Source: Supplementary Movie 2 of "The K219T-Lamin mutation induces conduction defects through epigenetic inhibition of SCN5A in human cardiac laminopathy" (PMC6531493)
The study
The authors reprogram skin fibroblasts from members of a family with a heart disease into induced pluripotent stem cells (iPSCs), differentiate these into cardiomyocytes, and compare cells carrying the heterozygous K219T mutation in LMNA (the gene for the nuclear proteins Lamin A/C) with control cells from healthy relatives without the mutation.

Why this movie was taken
It is part of the basic description of the differentiated cultures; Supplementary Movie 1 is the K219T counterpart. By file order and caption this one is the control (CNTR) culture. The file name visible on screen reads "ko1 b TRAP diff 18_11_15_00" (start cut off), which the paper does not explain, so the genotype is not fully certain. Single panel, colour transmitted light, no fluorescent marker, 20x objective. The microscope's software toolbar and a mouse cursor are visible and are not part of the sample. No scale bar or clock is shown; the frame interval and culture day are not stated.

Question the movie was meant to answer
What, if any, spontaneous activity do the differentiated cells show, and where in the culture?

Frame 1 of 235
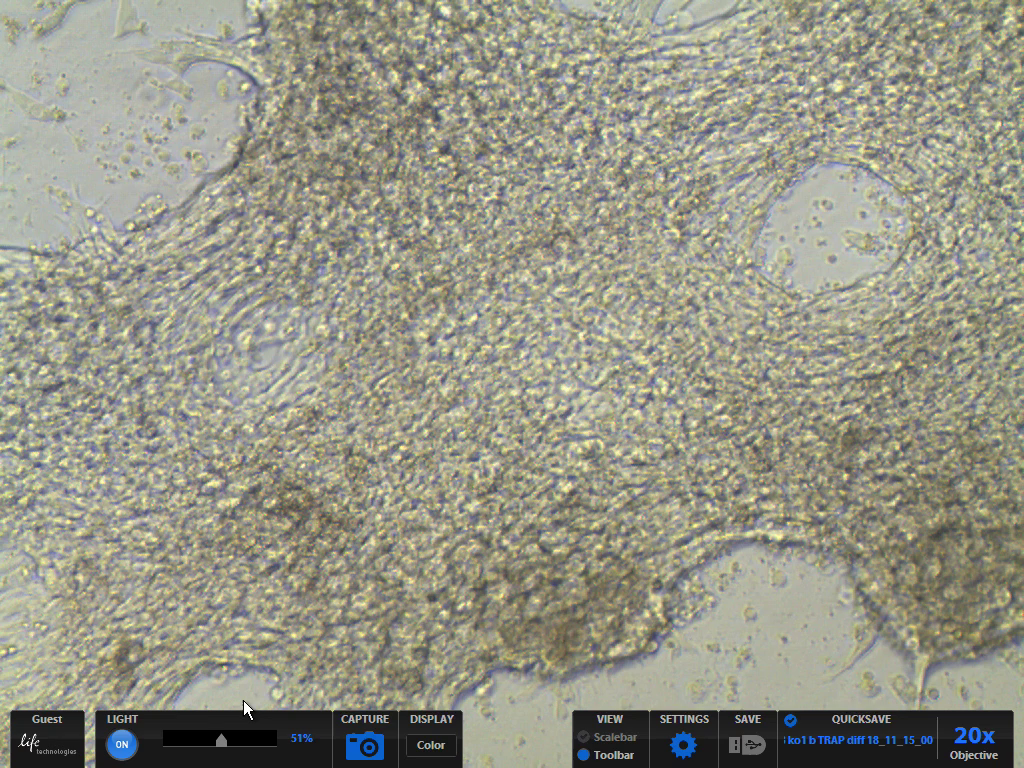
These iPSC-derived cells have grown into a connected, multilayered sheet that probably mixes cardiomyocytes with non-muscle cells; without a marker, the frame cannot tell them apart. The sheet is dense and granular, thickens into darker mounds beside the cell-free gaps, and thins to aligned, elongated cells that curve around the round opening and run along the edge of the large gap. That alignment suggests the cells pull on one another and on their attachments, as do the taut processes anchoring the margin to the dish. Rounded bodies in the gaps are probably dead or detached cells.

In other iPSC-derived cardiomyocytes, immature cells depolarise spontaneously, calcium entry triggers release from the sarcoplasmic reticulum, and myosin shortens the sarcomeres. Gap junctions pass the action potential between neighbours, so a patch can beat together and drag passive cells with it. Lamin A/C supports the nucleus and helps organise chromatin, and LMNA mutations can cause cardiomyopathy with conduction disease. This culture, probably the non-mutant control, should show the baseline activity against which K219T cells are compared.

The tissue looks intact and well attached, but one frame cannot show whether it is beating or at which phase. Repeated, reversible displacement, and how far it extends across the sheet, will be the test.

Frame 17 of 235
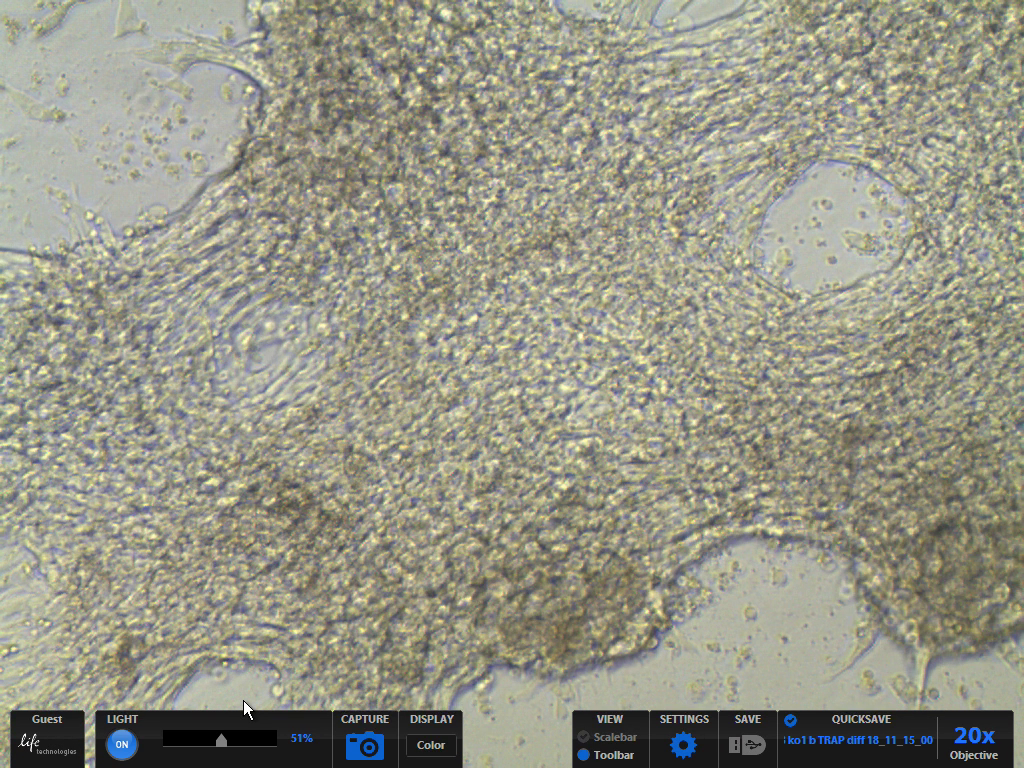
The sheet rests until about frame 11 and then begins to contract, starting in one place. By frames 13 to 15 the tissue on the outer side of the thin patch, below the upper-left gap, shortens: cells around it, including the patch, are drawn outward toward it while the centre of the sheet barely deforms. I will call this the outer flank. By frame 17 the rest of the sheet has joined. The dense margin reverses and is pulled inward from the gap, the rim of the lower gap and the mound beside it draw up into the sheet, and the patch returns past its start. Loose bodies in the gaps stay put, so the dish did not move.

A sudden local shortening followed within a few frames by shortening elsewhere fits an action potential that releases calcium and engages myosin, spreading from cells excited early. It is far too quick for crawling. The flank leads mechanically, which need not make it the pacemaker, and some distant movement is probably drag. A return to rest and a repeat would confirm a beat.

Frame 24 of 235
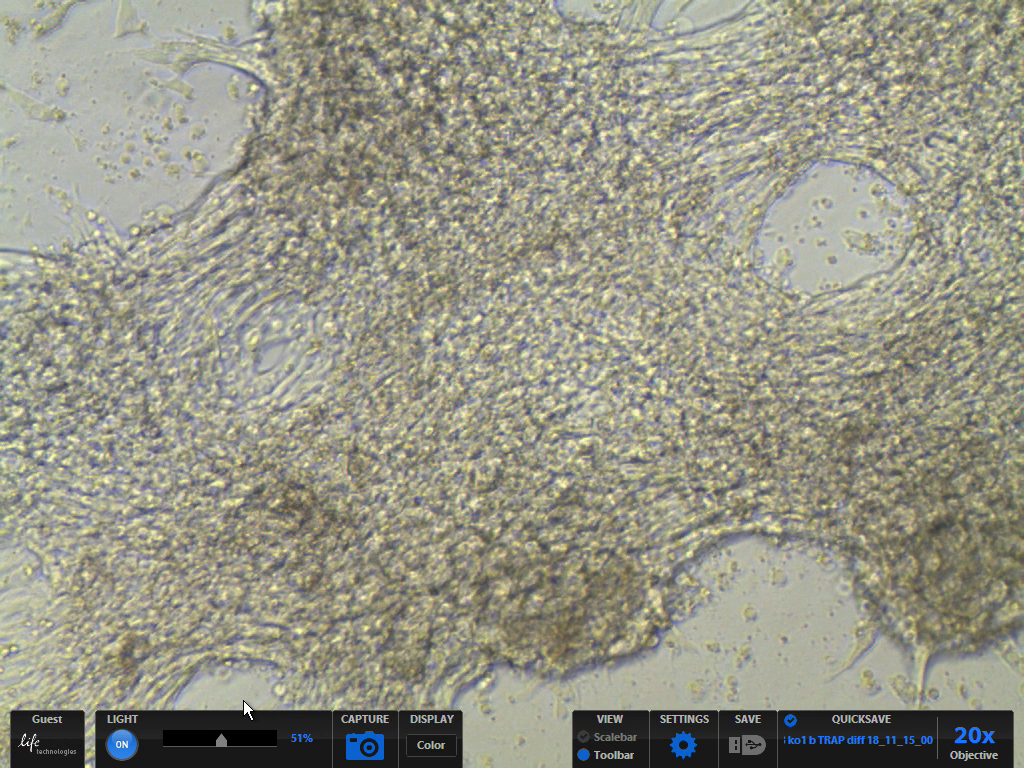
The contraction keeps building across the whole sheet: average displacement roughly doubles from frame 17 to frame 24, when it is close to nine tenths of its maximum for this beat. The dense margin at the upper-left gap and its strand move steadily inward, the rim of the lower gap and the neighbouring mound are drawn up into the sheet by nearly as much, and the near rim of the round opening is pulled toward the centre. The tissue converges on the middle of the sheet, where cells are packed closer together, so active muscle probably lies there and not only beside the gaps.

The outer flank, which shortened first, is already lengthening again, either because its cells release first or because the stronger centre stretches them. The thin patch, squeezed at the start, opens from about frame 20, and the band of aligned cells between it and the margin lengthens by about 4% in area. These cells are therefore probably stretched passively by their neighbours, although a shift in focus may sharpen the patch. The sheet has not yet begun to relax.

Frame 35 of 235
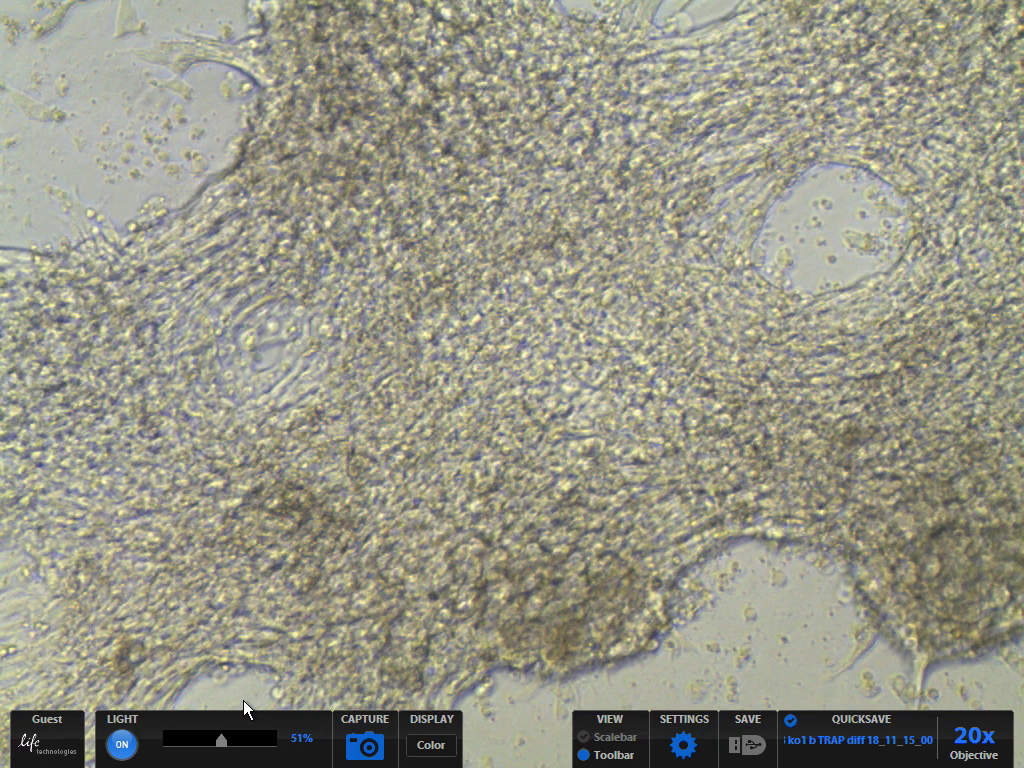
The contraction reaches its peak and then the sheet relaxes. Displacement continues to grow to about frames 28 to 31, and from about frame 32 the tissue moves back everywhere, so that by frame 35 little more than a third of the peak displacement remains. The dense margin and its strand ease outward toward the upper-left gap, the mound beside the lower gap has returned most of the way, and the gap's rim and the edge of the round opening are following more slowly. The loose bodies stay put.

This whole-sheet recoil identifies the inward position as contraction and the outward position as rest. It is what falling cytosolic calcium and detaching myosin would allow, with the stretched aligned cells and the attachments to the dish helping to pull the sheet back. The mound beside the lower gap lets go before the centre, where shortening is still strong at frame 33. The release takes fewer frames than the rise, probably because the rise adds together regions that begin at different times.

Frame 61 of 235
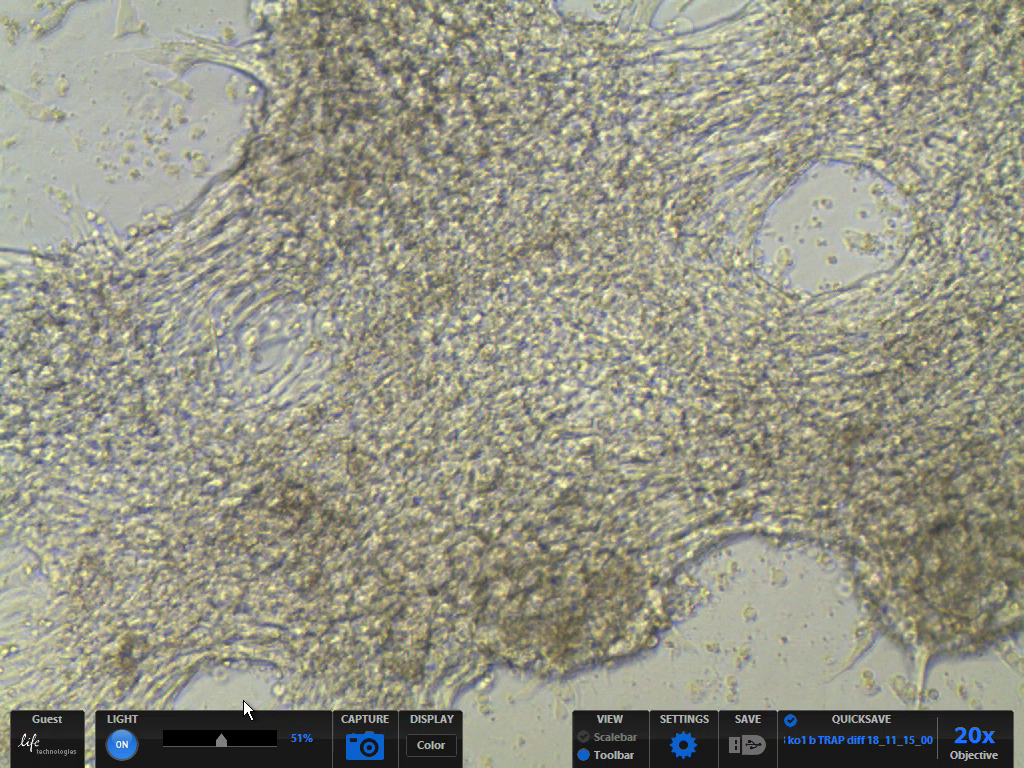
The sheet finishes relaxing, rests, and contracts again, so the movement is a repeating beat. The tissue is nearly back at its starting positions by about frame 39 and stays there to about frame 54. At frames 55 to 57 the outer flank again shortens first and draws the thin patch outward while the centre barely deforms. By frame 61 the centre has joined: the dense margin and strand are pulled inward, the lower gap's rim and the mound beside it are drawn strongly up into the sheet, and displacement is almost three quarters of the last peak. Loose bodies stay put.

The onset comes about 40 frames after the first, with the same leading site and the same reversal. Such repetition fits spontaneous pacing: cells depolarise slowly to threshold during the rest, excitation spreads, and calcium switches on myosin. In other iPSC-cardiomyocyte sheets a wave of excitation can start contraction at several sites, in an order that does not match the electrical one (PMC7511828), so the flank may simply be quick to shorten.

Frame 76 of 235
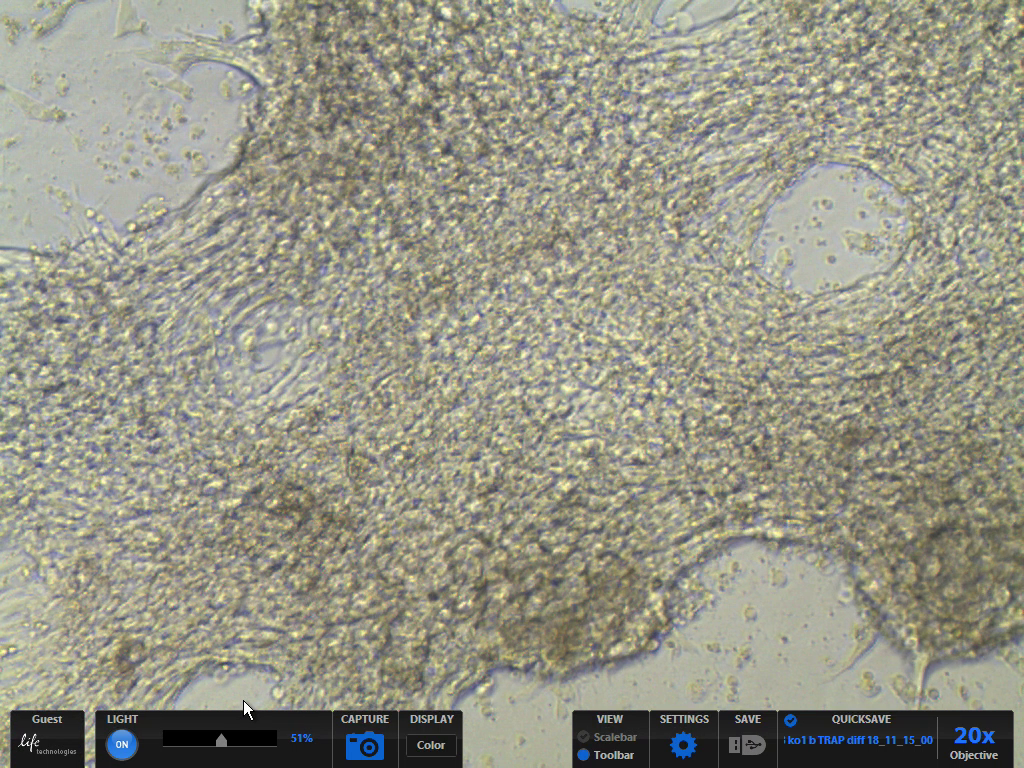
The second contraction completes and is released. Displacement still rises after frame 61, peaks at about frames 68 to 71, and falls quickly from about frame 72, leaving less than a third by frame 76. The dense margin moves outward toward the upper-left gap, the mound beside the lower gap has almost returned, and the aligned cells between margin and patch shorten back as the pull on them ends. The loose bodies stay fixed.

The rise and the release match the first beat in size and duration, so each excitation drives a nearly identical cycle of calcium release, myosin shortening and recovery. Both rims of the round opening were pulled away from it at the peak and now come back, as expected of an inert hole held open between contracting regions. The lower gap's rim lags behind its neighbouring mound, so relaxation is not simultaneous across the sheet; uneven calcium removal or uneven load could each explain this.

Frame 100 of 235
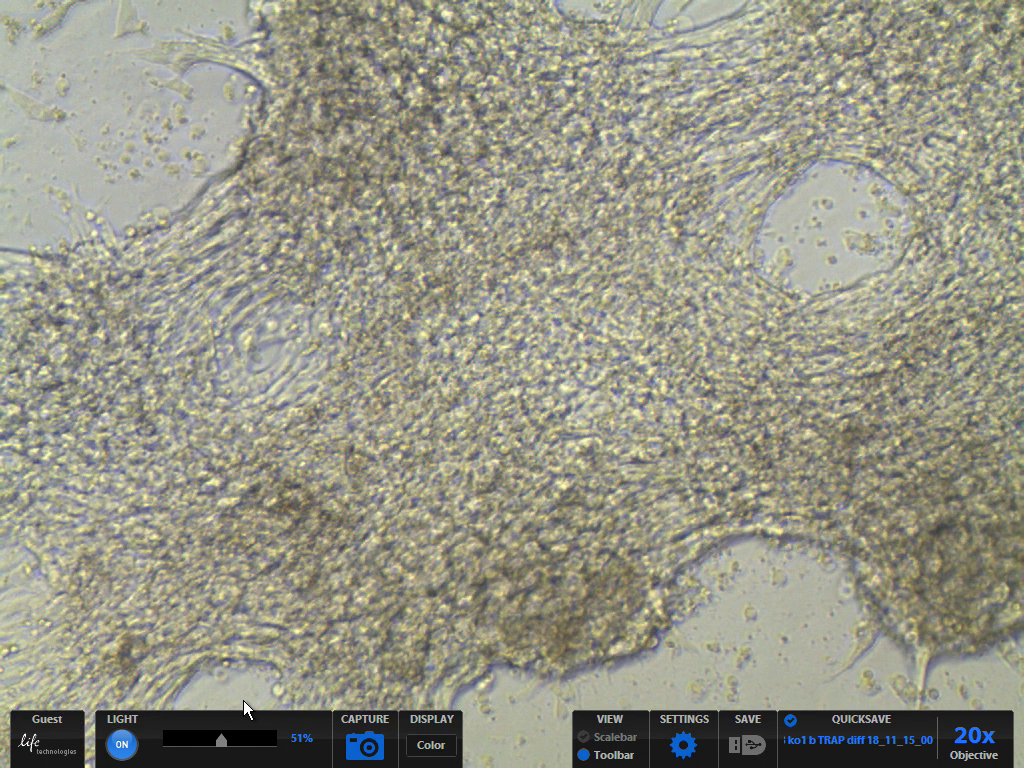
The sheet finishes relaxing by about frame 80, rests to about frame 94 and then starts its third beat. At frames 95 and 96 the outer flank again shortens ahead of the rest, carrying the thin patch and the nearby margin outward. By frame 100 this has reversed: the dense tissue and its strand are drawn inward from the upper-left gap, the lower gap's rim and the mound beside it are pulled into the sheet, and displacement is a little over half its usual peak. Loose bodies stay put.

The onset follows the last by 40 frames, and the flank has led each of the three beats, so the activation pattern is stable as well as regular. A fixed early site is what one would expect if excitation reaches the field from the same side every time, or if the flank's cells couple calcium to shortening fastest. The aligned cells between margin and patch lengthen as the muscle around them shortens, which suggests that they are mostly passive.

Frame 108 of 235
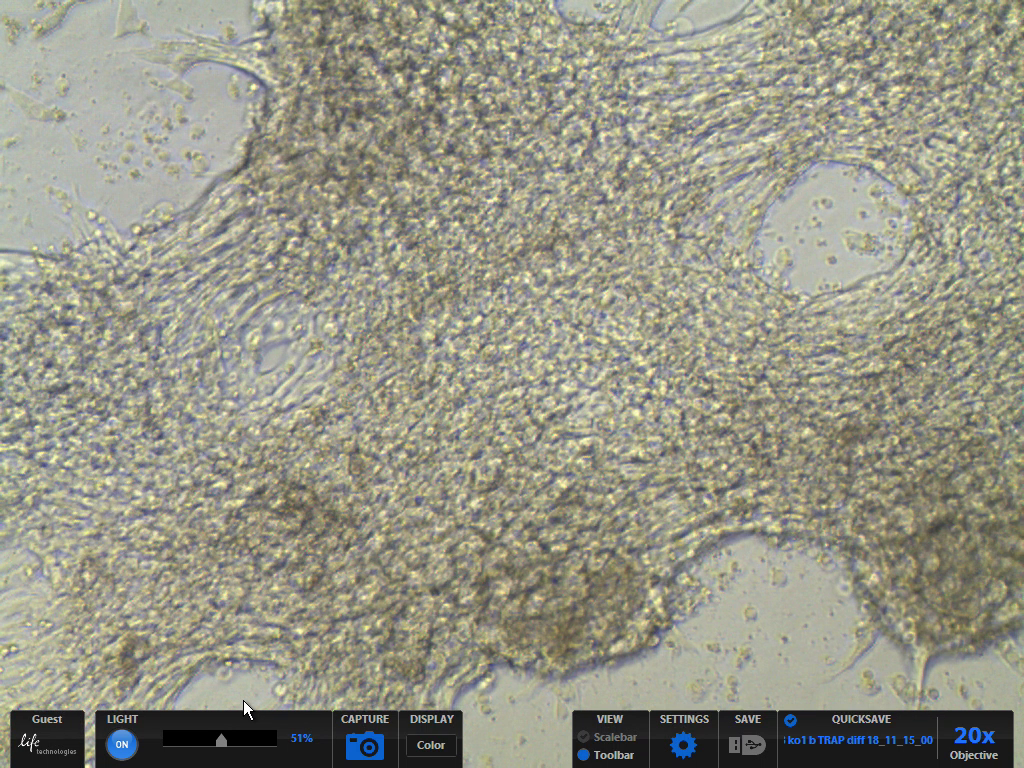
The third contraction builds to nearly its full extent. From frame 100 to frame 108 displacement almost doubles across the sheet: the dense margin at the upper-left gap moves much farther inward, the rim of the lower gap is drawn higher, and the near rim of the round opening shifts farther toward the centre. The middle of the sheet continues to shorten, whereas the mound beside the lower gap has just passed its own peak and the outer flank is no longer shortened. Loose bodies stay put.

The thin patch opens during this stage, as it did from about frame 20. Because the opening accompanies rising tension, its flat cells are more likely being stretched by the surrounding muscle than re-expanding during relaxation; a small focus shift may add to the effect. The slow later part of the rise probably reflects the centre continuing to pull while the flank gives way, with calcium and myosin activity sustained there. The patch itself need not contain beating cells.

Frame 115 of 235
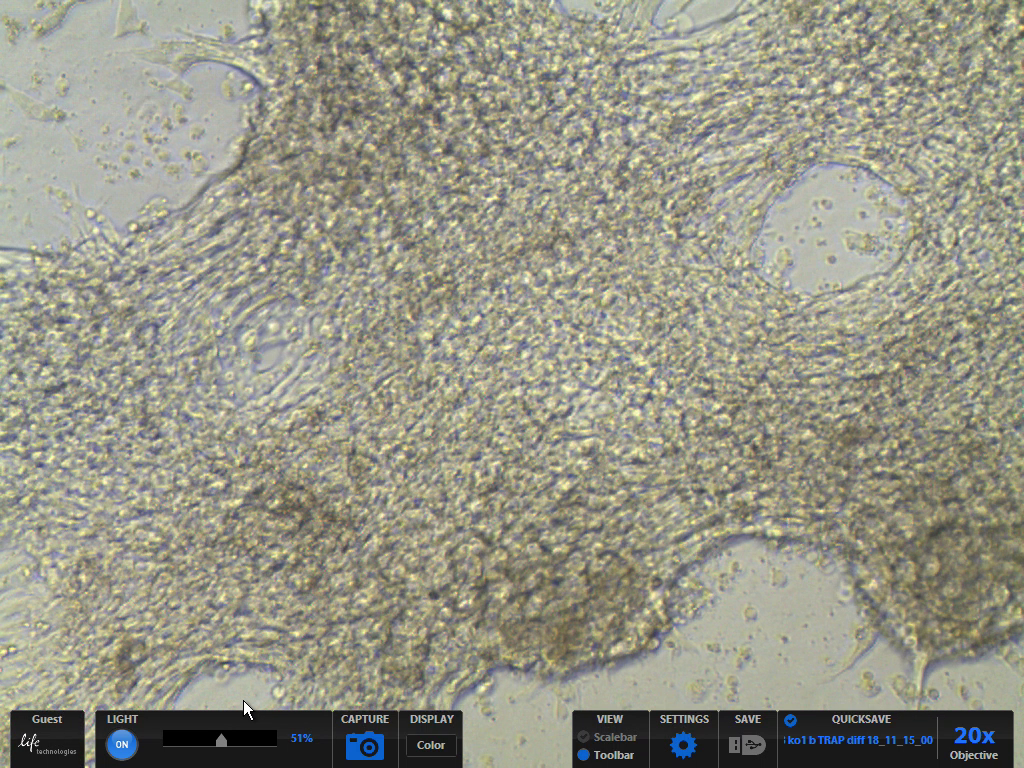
The contraction peaks and the sheet begins to relax, reaching about half of its peak displacement by frame 115. Tension holds to about frame 112. Then the dense margin and rounded cells move steadily back toward the upper-left gap through frames 113 and 115, and the mound beside the lower gap drops back even faster. The lower gap's rim and the near rim of the round opening still keep most of their displacement. Loose bodies in the gaps stay put, so the tissue is recoiling.

Myosin is probably releasing as calcium is pumped back into the sarcoplasmic reticulum, and the stretched cells and attachments help restore the resting shape. The mound leads and the centre follows, as in the first beat, so the order of relaxation also looks reproducible. The thin patch remains fairly open while the margin recoils, so the margin and the whole-sheet movement mark the phase of the cycle better than the patch does.

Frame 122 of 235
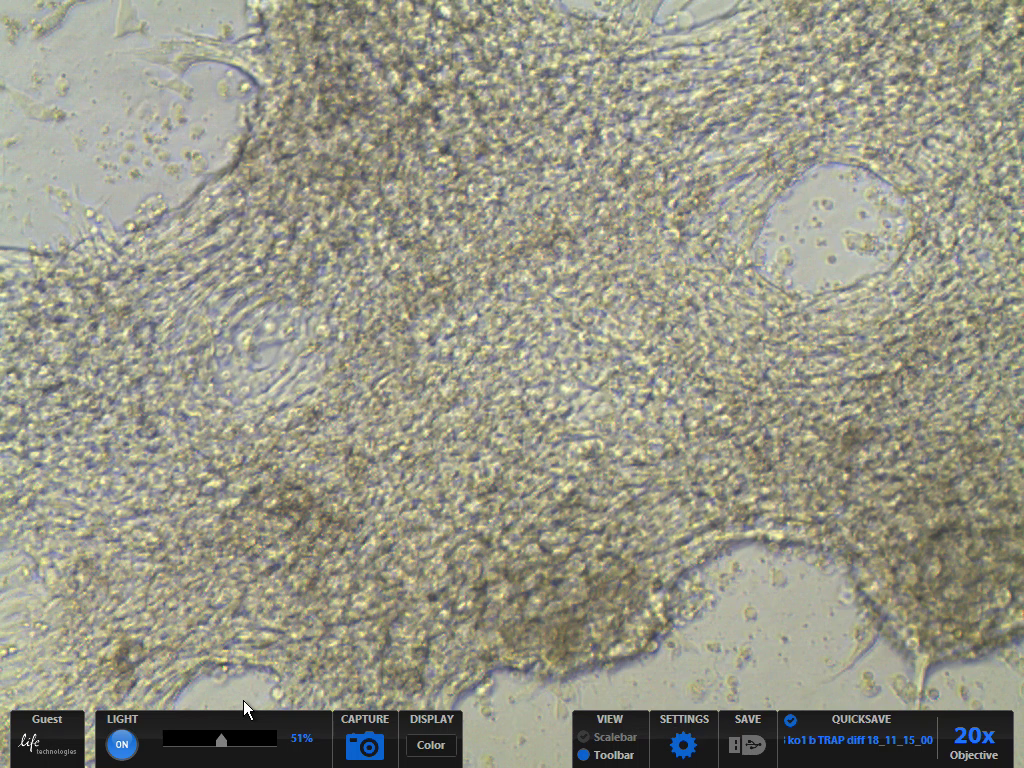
The sheet completes its relaxation. The recoil continues through frames 117 and 119, and by frame 122 only about a tenth of the peak displacement is left, shared by the margin, the lower gap's rim and the edge of the round opening. The tissue bordering the thin patch settles with everything else, and loose bodies stay put. Movement is fast to about frame 119 and very slow afterwards.

The shift near the patch belongs to this tail and is not a weak extra beat: it runs in the recoil direction and no region shortens. The quick part is probably myosin detaching as calcium falls, and the slow remainder viscoelastic settling of the sheet and its attachments, although lingering weak tension could look the same. Cytosolic calcium should now be low, and the cells probably begin the slow depolarisation that leads to the next excitation. Nothing here departs from the pattern of the two earlier beats.

